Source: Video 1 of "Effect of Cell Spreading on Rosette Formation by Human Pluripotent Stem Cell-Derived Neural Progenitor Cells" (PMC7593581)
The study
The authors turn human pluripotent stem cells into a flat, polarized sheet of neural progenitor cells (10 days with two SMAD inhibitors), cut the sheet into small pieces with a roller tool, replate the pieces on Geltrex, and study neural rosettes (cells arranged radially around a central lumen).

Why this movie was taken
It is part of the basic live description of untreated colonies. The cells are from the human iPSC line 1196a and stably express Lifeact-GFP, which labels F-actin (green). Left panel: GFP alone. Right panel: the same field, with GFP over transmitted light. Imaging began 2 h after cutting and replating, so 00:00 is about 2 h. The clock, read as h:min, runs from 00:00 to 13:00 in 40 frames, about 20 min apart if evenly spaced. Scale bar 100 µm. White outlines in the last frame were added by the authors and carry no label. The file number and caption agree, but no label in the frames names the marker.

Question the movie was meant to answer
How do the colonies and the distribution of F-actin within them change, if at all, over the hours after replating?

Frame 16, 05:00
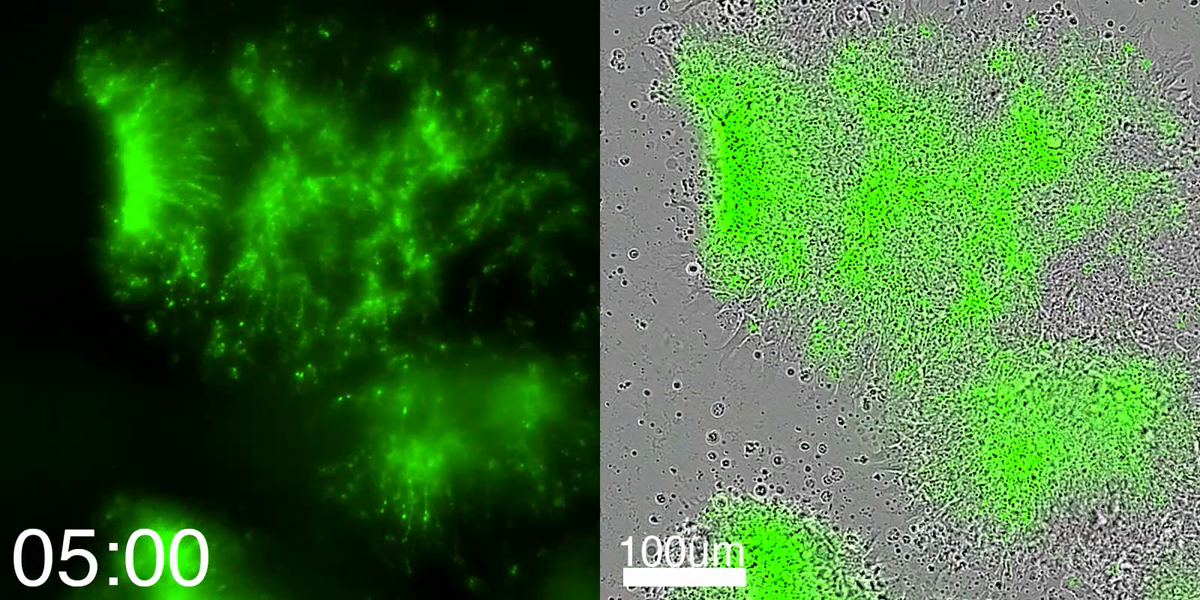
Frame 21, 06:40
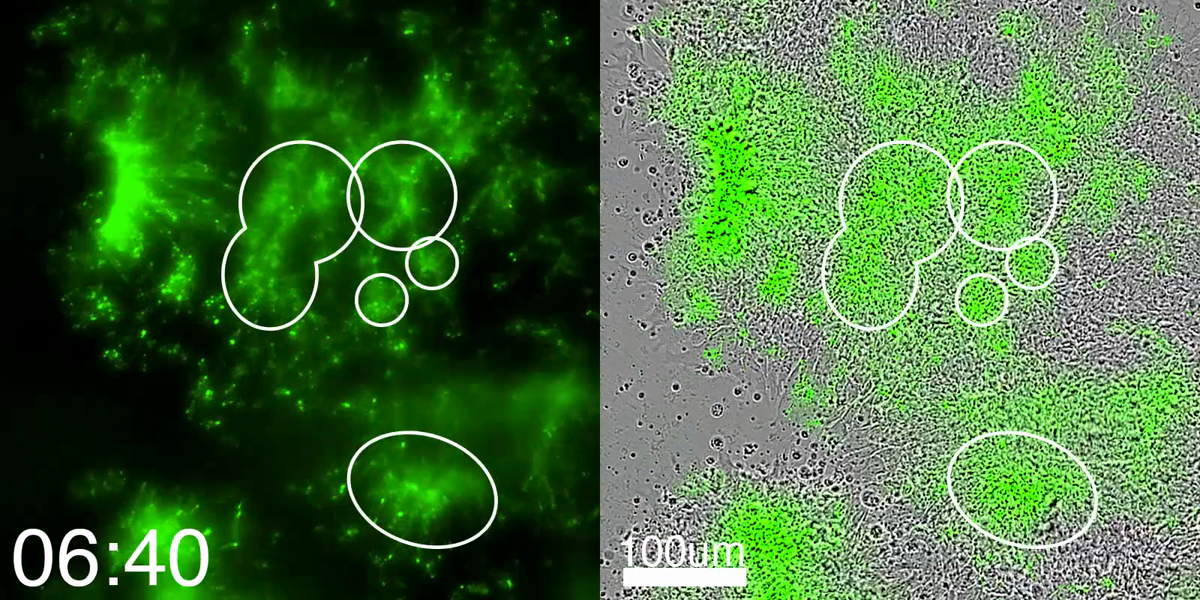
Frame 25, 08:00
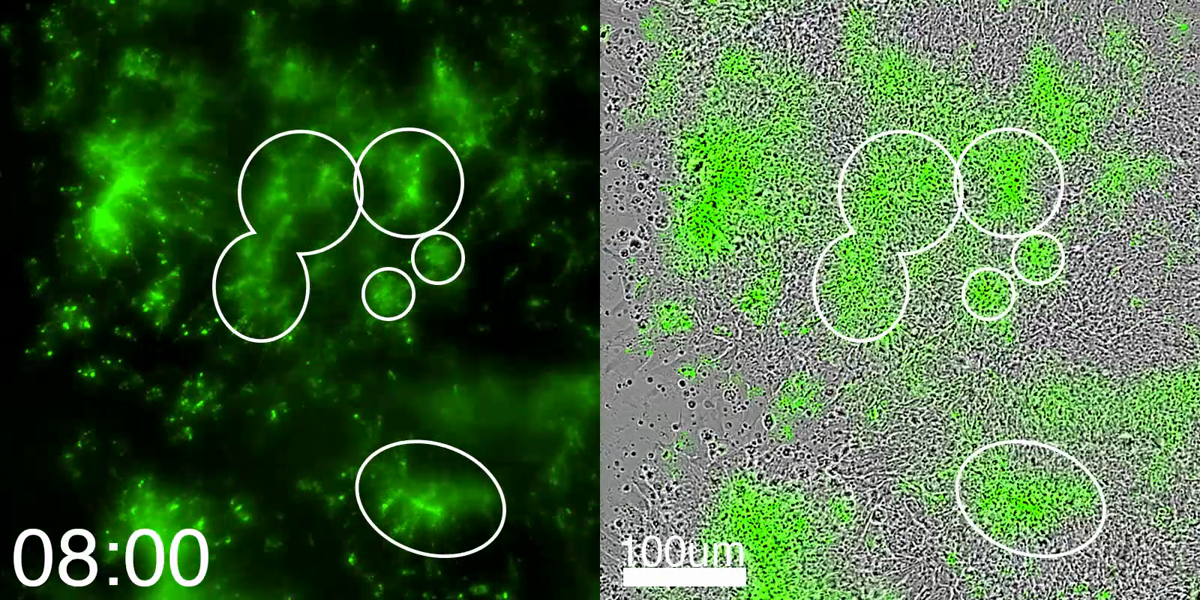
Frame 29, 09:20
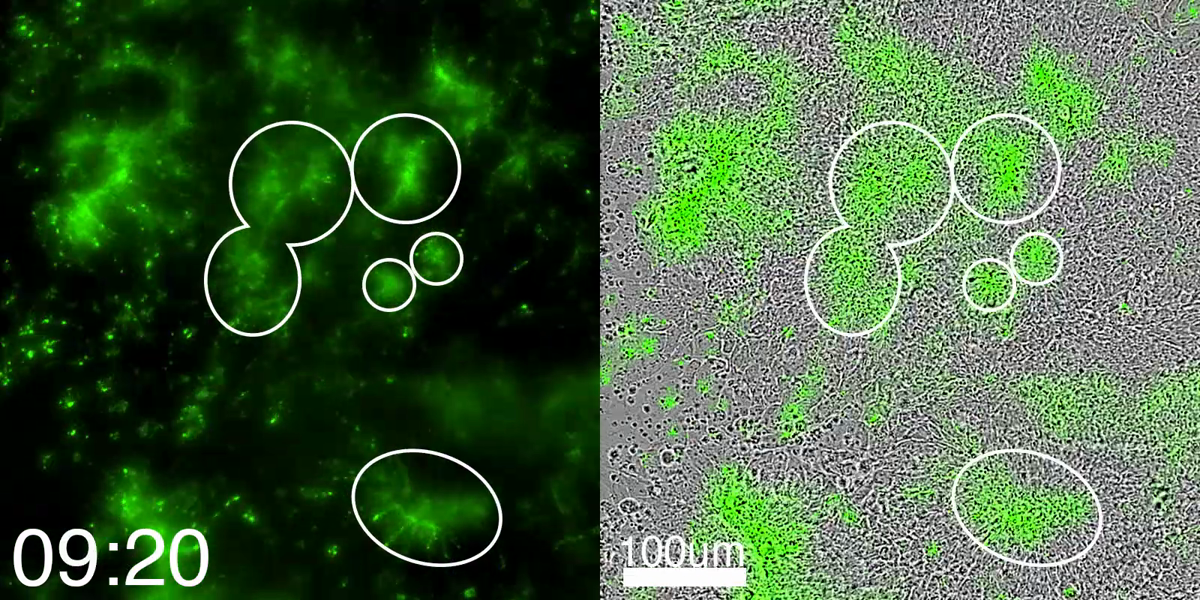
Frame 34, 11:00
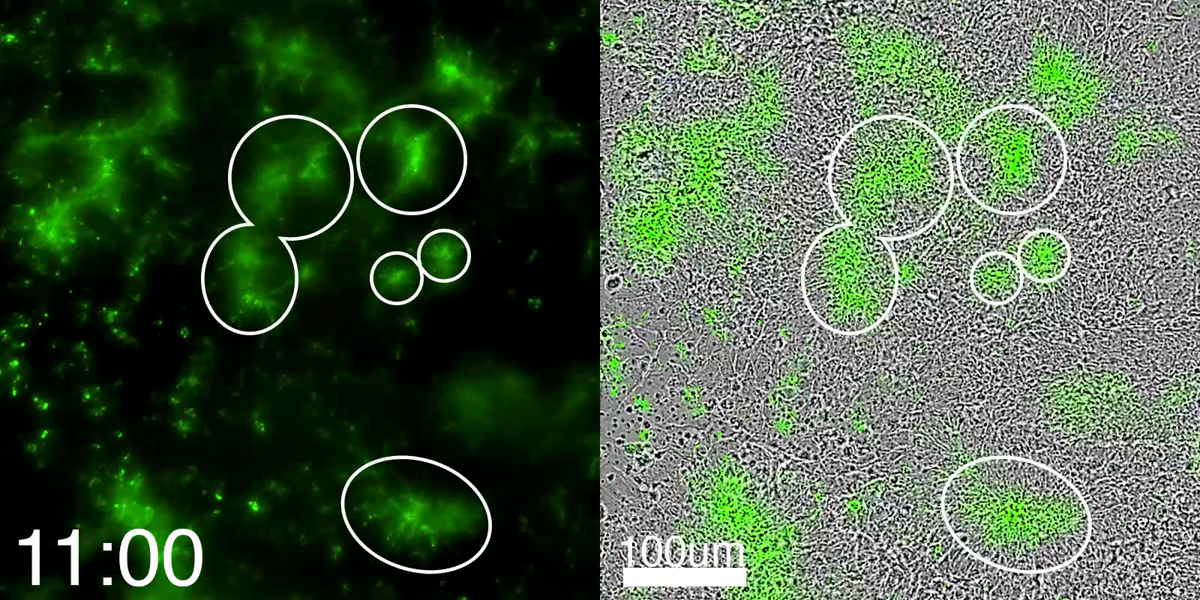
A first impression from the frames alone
The F-actin sheet may fragment by opening rimmed holes and thinning ligaments, like a dewetting film. Seen: F-actin-poor areas appear inside a once continuous F-actin pattern and become bordered by F-actin tracts. The clearest is about 75 by 30 µm and is outlined on several sides from about 09:20 to 11:20. A broad tract in the two-lobed region narrows to a thin line in the neck (07:40 onward), and the neck is nearly dark by 13:00. Transmitted light shows cells filling the dark areas. Known: contractile actomyosin sheets can tear into holes whose rims bundle filaments. Inference: the apical network may divide into rosette candidates by hole opening and ligament rupture, rather than each centre recruiting cells independently. Hole positions would then decide how many foci form. The focus jump at 04:40 weakens the early part of the sequence.

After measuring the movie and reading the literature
Spreading cell sheet breaks into gaps and remnants
In one filmed colony of human neural progenitor cells, the bright actin layer fades in patches as the sheet spreads, leaving two measured dark gaps and several bright remnants; the gap that could be followed did not behave like a growing, thick-rimmed hole in a dewetting film.

What would settle the cause, namely junction markers, height stacks, myosin or cutting, is absent here. Mechanism is therefore untested, and the measurements concern two gaps, one neck and one pair of foci in a single colony.

The neural sheet starts with apical actin across its whole surface and ends with scattered bright centres. The first reader proposed that it tears like a dewetting film: holes open, rims thicken and bridges snap.

The dark areas are real. The clearest, beside the old actin band, drops from 1.25 to 0.44 times the field mean between 07:40 and 10:00 and is enclosed for part of that time. Cell texture fills it in transmitted light. A second gap in the middle of the colony was there before the refocus at frames 14-15 and lasted through it, so the refocus did not create it. By eye, all four outlined regions in this colony border the middle gap, but none borders the clearest one.

The film analogy mostly fails. The clear gap narrows from 56 to 32 px as it opens towards the margin, and two of its three rims fade. The third keeps a nearly constant raw brightness while its surroundings halve. Relative to the field it rises 2.6-fold, so if bleaching explains the falling field it did gain material. The neck dims from 0.84 to 0.37 of its lobes; its fine strands narrow briefly, then broaden, and it remains brighter than its flanks at the end. No rupture is seen. The two small foci move together, 71 to 43 px, unlike separating fragments.

What the motion shows is uneven spreading: puncta left of the clear gap move out faster than its right border (read by eye). I infer that the layer is stretched and diluted there while compact patches hold. The paper names the ingredients: localized constriction, dilution by expansion, and fission of domains in the PODXL movie. Interior gaps open clearly in one of three comparable movies, the PODXL control, with early saturation as a caveat; the inhibitor and LPA movies are ambiguous. More rosettes under ROCK inhibitor weighs against contractile tearing, though some active myosin remains.

Subdivision of a continuous apical layer into remnants is thus supported, and is largely the authors' own account. The enclosed gaps are an undescribed detail. Whether gap position sets the number of centres is open, and the two gaps here disagree.

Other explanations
1. Contractile dewetting: hole growth, rim bundling, ligament rupture (about 12%). For: 2 of 2 gaps enclosed; right rim rising relative to the field; brief neck-strand narrowing; lobe peaks 76 px apart (28) and 86 (40); the authors' reported fission in movie 2. Against: height falls 56 to 32 px; 2 of 3 rims fade; neck unbroken; the small pair converges; no outlined rosette borders the clearest gap. More rosettes under ROCK-i also counts against it, weakly, because some p-MLC remains. Deciding test (laser cutting, myosin titration) cannot be run here.
2. Focus, height or haze as main cause (about 15%). For: one-frame refocus at 14-15, widefield haze, falling background; no z-stack. Against: central gap spans the refocus, the upper-left gap deepens smoothly long after it, PODXL shows gaps.
3. Foci arising independently, gaps merely what lies between (about 13%). For: bright foci must lie outside dark gaps; right-region maximum rose 189 (20) to 220 (31). Against: the two small foci only dim (179 to 97, 159 to 129), more like retained parts than new ones.

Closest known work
Nearest, opened: PMC7593581 (source). Same: uniform apical sheet to foci, dilution by spreading, fission of domains. Left as new: only the description of enclosed gaps between remnants, in 1 Lifeact colony and 1 PODXL control colony. Opened in passages: PMC6205811: tissue area and ROCK-dependent contractility set rosette number in micropatterned human neuroepithelium; the passages read do not describe splitting by gaps. Abstract openings only: PMC5490010, dewetting of endothelial cells with an actomyosin cable round tunnels, within a cell; PMC8786814, wetting model of cell monolayers; PMC12238380, lumen nucleation and fusion in organoids, the reverse direction.

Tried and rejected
Automatic basin area failed as a growth curve for the upper-left gap because it merges with open background in many frames; line profiles were used. Baseline-subtracted right-rim mass rose 423 to 2303, against my reading, but mainly because the baseline fell; the raw band mean is flat. Automatic gap counts in movie 7, movie 6 and early main frames include spaces outside or between colonies, so treatments are not compared by count. Speeds come from a kymograph read by eye, not tracking. Checks were script errors.

